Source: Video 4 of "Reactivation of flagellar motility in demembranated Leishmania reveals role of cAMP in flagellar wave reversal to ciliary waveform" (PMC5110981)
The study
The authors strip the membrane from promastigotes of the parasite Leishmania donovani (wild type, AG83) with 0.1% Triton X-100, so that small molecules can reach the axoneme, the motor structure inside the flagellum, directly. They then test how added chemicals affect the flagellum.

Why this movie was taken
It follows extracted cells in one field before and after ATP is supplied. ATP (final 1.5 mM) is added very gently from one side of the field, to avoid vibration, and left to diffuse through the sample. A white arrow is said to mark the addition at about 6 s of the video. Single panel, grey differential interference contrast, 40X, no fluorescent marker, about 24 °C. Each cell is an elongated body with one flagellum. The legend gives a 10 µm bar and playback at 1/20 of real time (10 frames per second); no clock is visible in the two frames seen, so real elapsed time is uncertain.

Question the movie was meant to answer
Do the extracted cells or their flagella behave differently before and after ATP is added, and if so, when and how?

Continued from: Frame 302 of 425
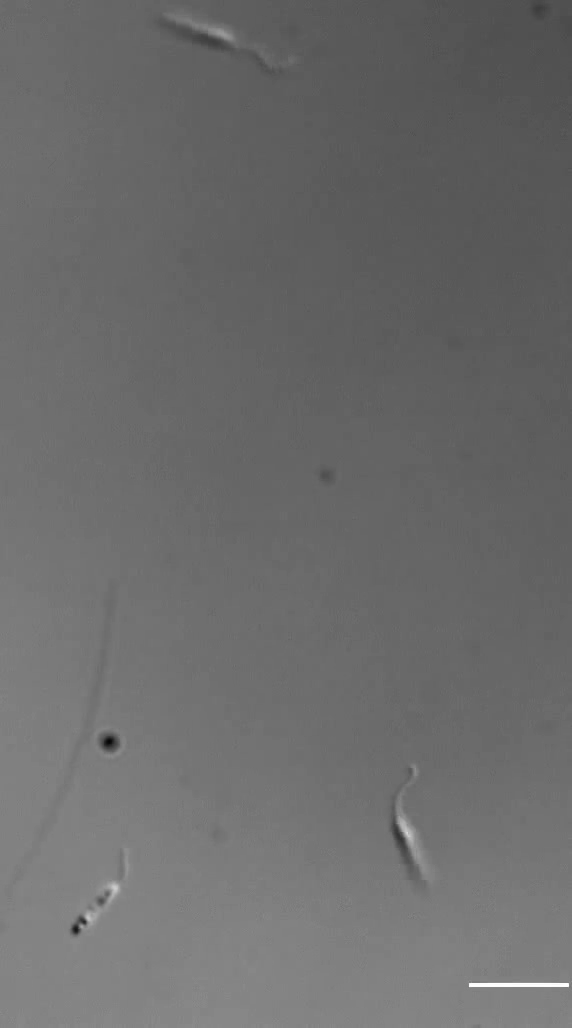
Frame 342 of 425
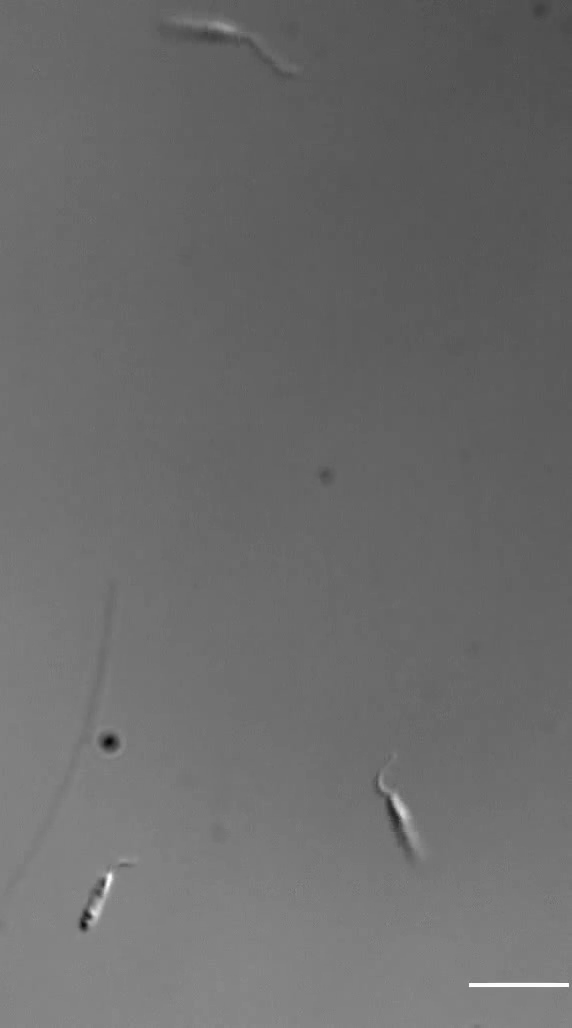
The third cell's axoneme has now reactivated, which makes weak beating, not passive tilt, the likelier cause of its earlier flagellar swing. Its flagellum stays nearly straight to frame 315, bends at its tip by 320–325, and folds sharply sideways at its base by frame 342, as the body rotates about 20° in response. The bend travels tip to base, but less than one cycle is visible.

The response order (lower, upper, third cell) follows distance from the ATP side, roughly 15, 27 and 45 µm. The spacing does not: the lower and upper axonemes began within a few images of each other, and the third some 60 later. A spreading ATP front may set the order, but extraction damage or uneven flow probably adds delay to the third.

The lower cell's beat shortens to about four new images per cycle, and it moves about 2 µm, mostly flagellum-first, while the other two bodies hardly advance. This strengthens the case for swimming. At 5 ms per image such a beat would be near 50 per second, twice the 20–25 known in living Leishmania (PMC7595685), so the images are probably further apart in time than that. The upper flagellum bends deeply and its body rocks about 20°, but without net propulsion.

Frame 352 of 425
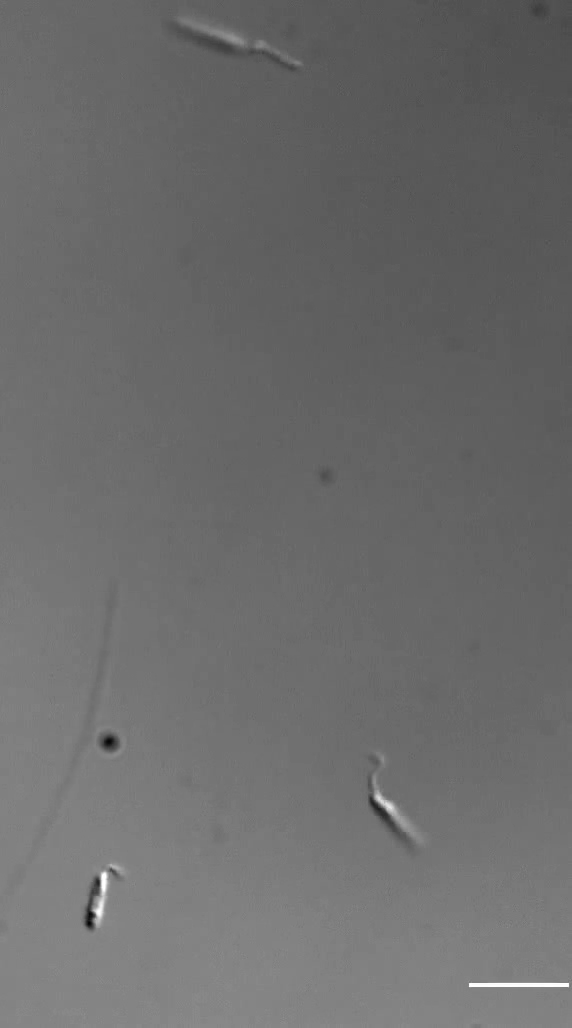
All three ATP-driven axonemes keep cycling, and the lower cell's beat is now faster and stronger. Its flagellum alternates between an S-bend (frames 342 and 347) and a broad hook (345 and 350), then curls at the tip by 352. This suggests a cycle of only two or three new images, against about four just before, probably as rising ATP shortens dynein's wait for nucleotide. But the flagellum changes shape so much between images that the beat has reached the limit of what the recording can follow, so missed beats are possible and wave direction cannot be confirmed here.

The recoil grows too: the body tilts about 30° between frames 350 and 352. At matching phases the cell gains roughly 0.5 µm flagellum-ward while the third cell's body hardly advances, which supports swimming.

The third axoneme remains slower, its basal fold deepening as its body turns about 10°. The upper flagellum briefly curls its tip, then bends near the base as its body rocks.

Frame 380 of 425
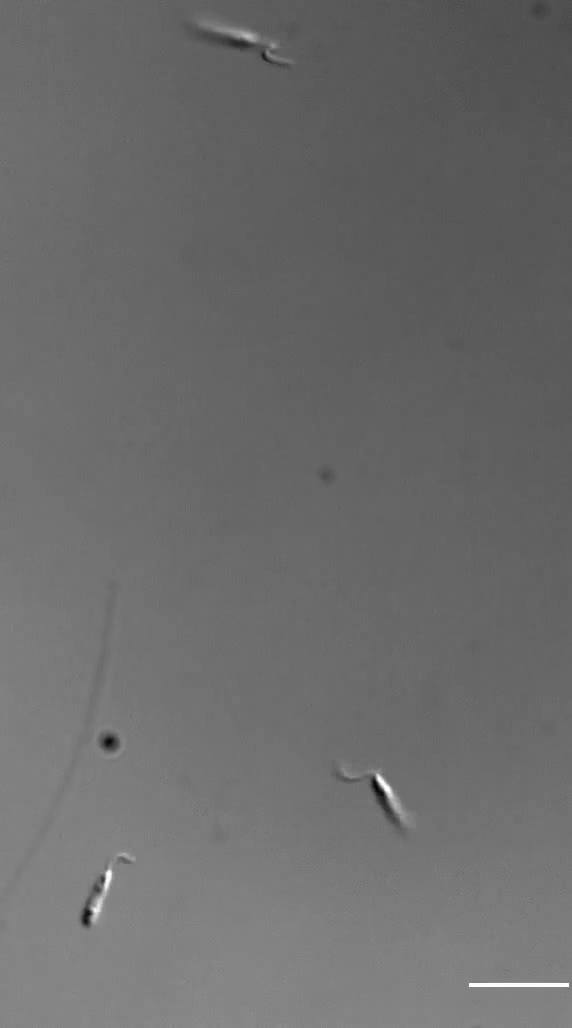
ATP keeps all three axonemes cycling, and the lower cell is turning its beat into steady progress. Its flagellum passes repeatedly from a broad sideways hook through a basal fold to a raised, curled form, while the body rocks in response. At matching phases (352 and 375) the cell has advanced about 1.5 µm flagellum-first while the third cell's body moves less than 0.5 µm, which makes shared flow unlikely. A whole cycle fills only about three new images, too few to track wave direction securely.

The third cell's axoneme is still slow, holding its basal fold to frame 367 before opening it. By frame 380 the proximal flagellum is straighter and the bend lies farther out, as the body turns about 15°. This could be a base-to-tip reversal, or a fresh distal bend replacing the old one. Lower ATP or extraction damage probably explains its slower cycling.

The upper flagellum curls at its tip (360), straightens, then folds sharply near its base (375–380). Its body moves about 1 µm flagellum-first: the first hint of propulsion, though one stroke could reverse.

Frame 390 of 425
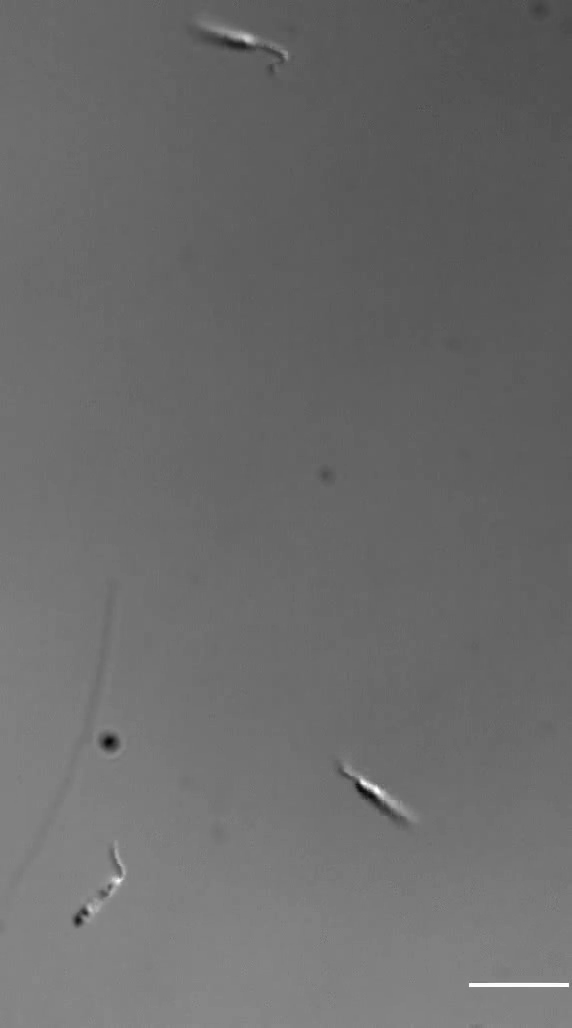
The third cell's axoneme is clearly slower than the other two, and its wave now runs base-to-tip. The sideways distal bend seen at frame 380 fades toward the tip by 385, while an opposite bend grows at the base from 387 and sharpens into a kink by 390. The body turns about 25° in reaction without clear progress. This favours the reversal I raised earlier. Living Leishmania use base-to-tip strokes to rotate the cell, and these are slow, about 5 per second against 20–25 for the tip-to-base beat (PMC7595685). One slow stroke could still be uneven sliding in an axoneme low on ATP or damaged by extraction.

The upper axoneme has sped up. It folds near its base at 380, extends with a tip hook by 382, and repeats both shapes at 385 and 387, probably as ATP rises around its dyneins. With only two new images per repeat, missed beats are possible. At matching phases its body gains nothing measurable, so the earlier hint of propulsion is not yet strengthened.

The lower cell's hook returns after three new images (380, 387), with the cell roughly 0.5 µm farther flagellum-ward, so ATP still powers net swimming there.

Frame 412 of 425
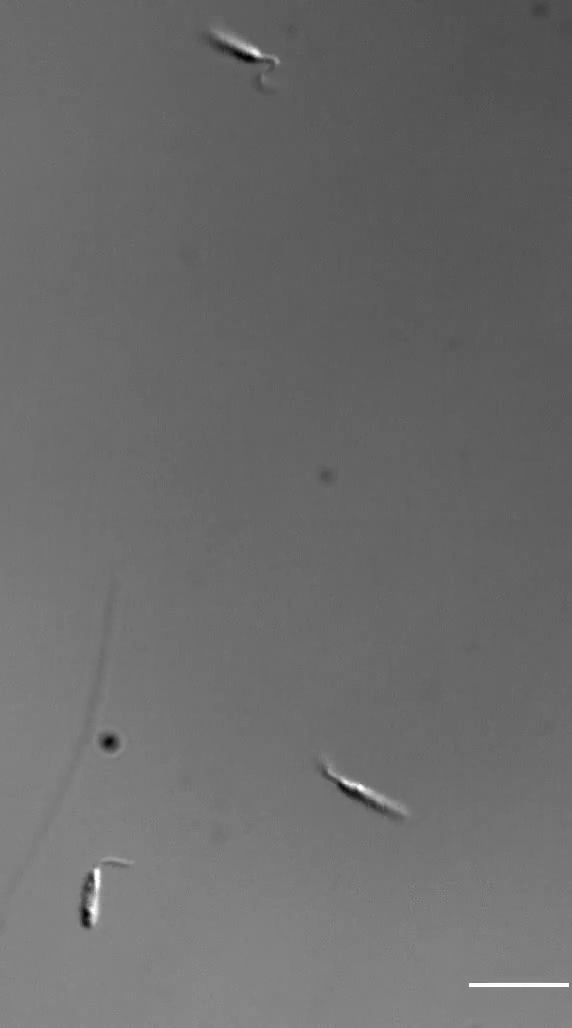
ATP now moves two of the cells flagellum-first. The lower cell advances about 1.3 µm at matching phases, while the upper cell advances about 1 µm in a roughly opposite direction, so shared flow cannot explain both. The upper flagellum's tip hook recurs at frames 390 and 400 with the body farther on, which supports weak swimming after the earlier lack of progress.

The lower flagellum passes through an extended form (390, 397, 405, 412) about every three new images, with a sideways hook in between. With so few views per cycle, this repeat may reflect sampling as much as the dyneins' true beat period.

The third axoneme still cycles slowly. Its bend broadens into a hook by 400, then an opposite bend appears distally at 405–407 and reaches the base as a sharp fold by 412. Its body turns about 35° in reaction, with no clear progress. This stroke runs tip to base, the reverse of the stroke before it, so this axoneme probably changes wave direction between strokes, perhaps through irregular dynein control at low ATP or after extraction damage.

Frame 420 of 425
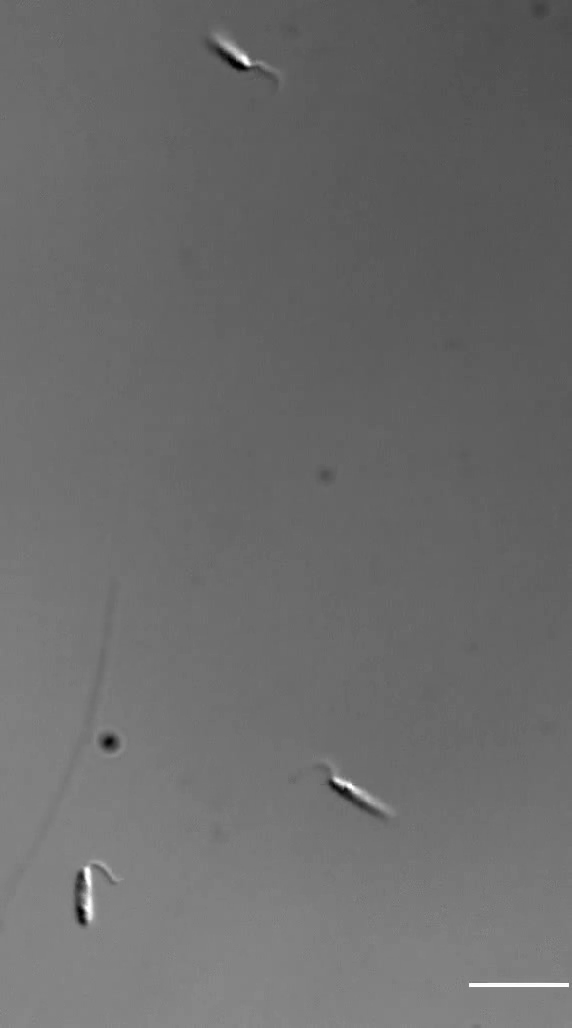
ATP is still cycling all three axonemes, each at its own pace. The lower cell keeps swimming: its flagellum folds sideways at 415, reaches forward again at 417, then arches over by 420, while its body rocks about 15–20°. At similar body angles (412 and 417) it gains about 0.7 µm flagellum-first, while the third cell's body hardly advances.

The upper axoneme alternates basal folds (412, 417) with extended, down-curved shapes (415, 420). Its body rocks about 10° without clear advance between the extended phases, so its propulsion is weaker than the lower cell's. Its rear end is also blurring as the body looks shorter, probably because the cell is pitching out of the focal plane, which hides part of any advance.

The third axoneme stays slow. Its basal fold relaxes into a broader arch, perhaps with a faint opposite curve near the tip, as the body turns under 10°. That could begin another tip-to-base stroke, but is too slight to settle direction.

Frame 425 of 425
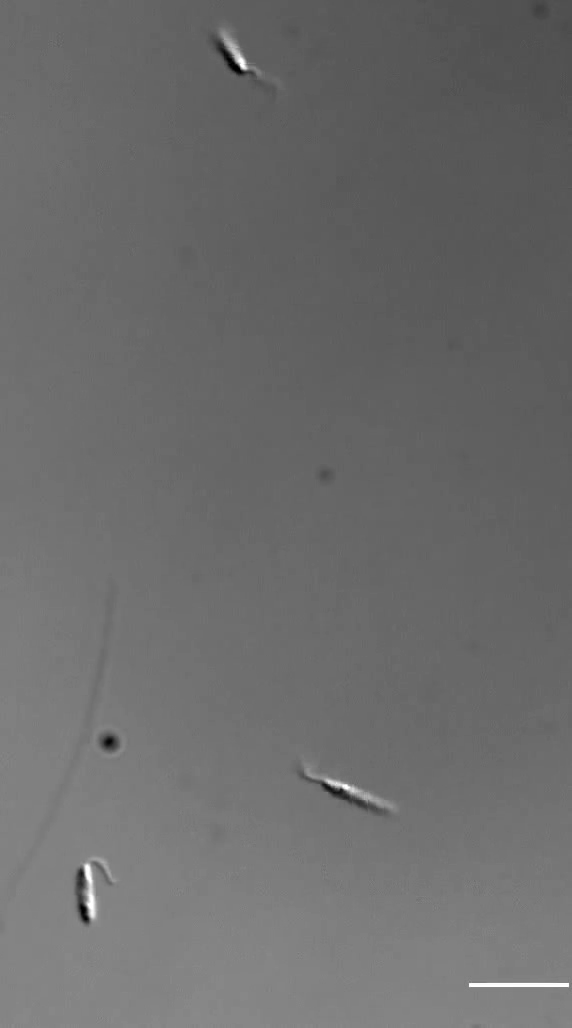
ATP still drives all three axonemes as the movie ends, so reactivation persists to the last frame. The lower flagellum goes from an arch (420) to an opposite distal trough, its base fading from focus (422), then to a short extension with a hooked tip (425). The body swings about 20° in reaction, and the focus loss suggests out-of-plane bending or roll. No matching phases recur here to test advance.

The upper flagellum folds sharply at its base by 422 and re-extends by 425, turning the body about 15° without clear progress. The third keeps its arch, turning only a few degrees; the faint opposite curve near its tip persists, but wave direction stays unsettled.

Overall, axonemes still before ATP beat afterwards, one clearly swimming. Membrane-stripped machinery therefore keeps the motors and enough coordination to bend, with the lost ATP probably the missing ingredient. This movie lacks an ATP-free addition control, so it cannot alone exclude a mechanical trigger.

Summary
A flagellum bends when axonemal dyneins use ATP to slide neighbouring doublet microtubules against linkages that limit the sliding. Detergent removes the membrane and lets the cell's own ATP escape. Before the ATP mark (frame 77, about 3 s of video), the two clear axonemes held fixed bends while their cells drifted passively, consistent with rigor. They stayed still until the lower flagellum hooked at its tip at frames 162–170. That bend reached the base by frame 201, a tip-to-base wave. The upper axoneme restarted almost together with it, by frames 170–172, and the third, farthest cell clearly at 315–329. Beating continued to the end. The lower cell's beat shortened steadily, from about 19 new images per cycle to 9, 6, 4 and then about 3, as expected if ATP was still rising.

The lower cell moved roughly 9 µm between frames 242 and 425, flagellum-first, while the third moved under 2 µm and mainly turned. The upper advanced about 3–4 µm, mostly after frame 345. The cells' different directions argue against shared flow; the fixed specks cannot, because they also ignored the early drift. Each image is held for two or three frames. At 5 ms per image the late beat would exceed 60 per second, against 20–25 in living Leishmania (PMC7595685) and about 19 in a reactivated cell filmed at 200 images per second for the same paper. The images are therefore probably further apart, and real times cannot be trusted.

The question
Yes. Before ATP, and for about 3 s of video after the mark, the flagella kept their shapes (frames 1–155). Bending began at frames 162–170 in the lower flagellum, about 170 in the upper, and 315–329 in the third. All three still beat at frame 425. The lower cell swam, best shown across frames 242–425; the upper also swam flagellum-first, more slowly (345–420).

The movie answers clearly whether and how behaviour changed. It answers when only in video time and order. It answers only partly whether ATP was the cause, because it shows no ATP-free addition, and few cells. Another extracted cell from the same paper, filmed without ATP, also kept a fixed bend while drifting. Sustained, accelerating beating makes a brief mechanical disturbance an unlikely explanation.

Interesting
Activation order followed distance from the side where ATP was added: lower, upper, then third. The timing did not scale with distance, since the first two started within a few images of each other and the third some 60 later. ATP arrival may set the order, with extraction damage or uneven flow adding delay. Confidence is low. Fluorescent ATP or caged ATP released uniformly, with many cells, would test this.

The third axoneme beat slowly and its wave direction changed: base-to-tip around frames 367–390, tip-to-base at 320–342 and again by 412. Removing the membrane may weaken the control that favours tip initiation, or low ATP may make sliding irregular. I am fairly sure of the change in direction but unsure of the cause. High-speed imaging across fixed ATP and calcium concentrations, with curvature traced along the flagellum, would separate these.

The lower cell's heading turned progressively in one direction, by roughly 55–60° from frame 77 to frame 425, beyond its rocking, and mostly after frame 300. Its beat may be asymmetric, or a nearby surface may steer it. I am fairly sure of the turn but unsure of the cause. Tracking many cells in three dimensions, near and far from glass, would test this.

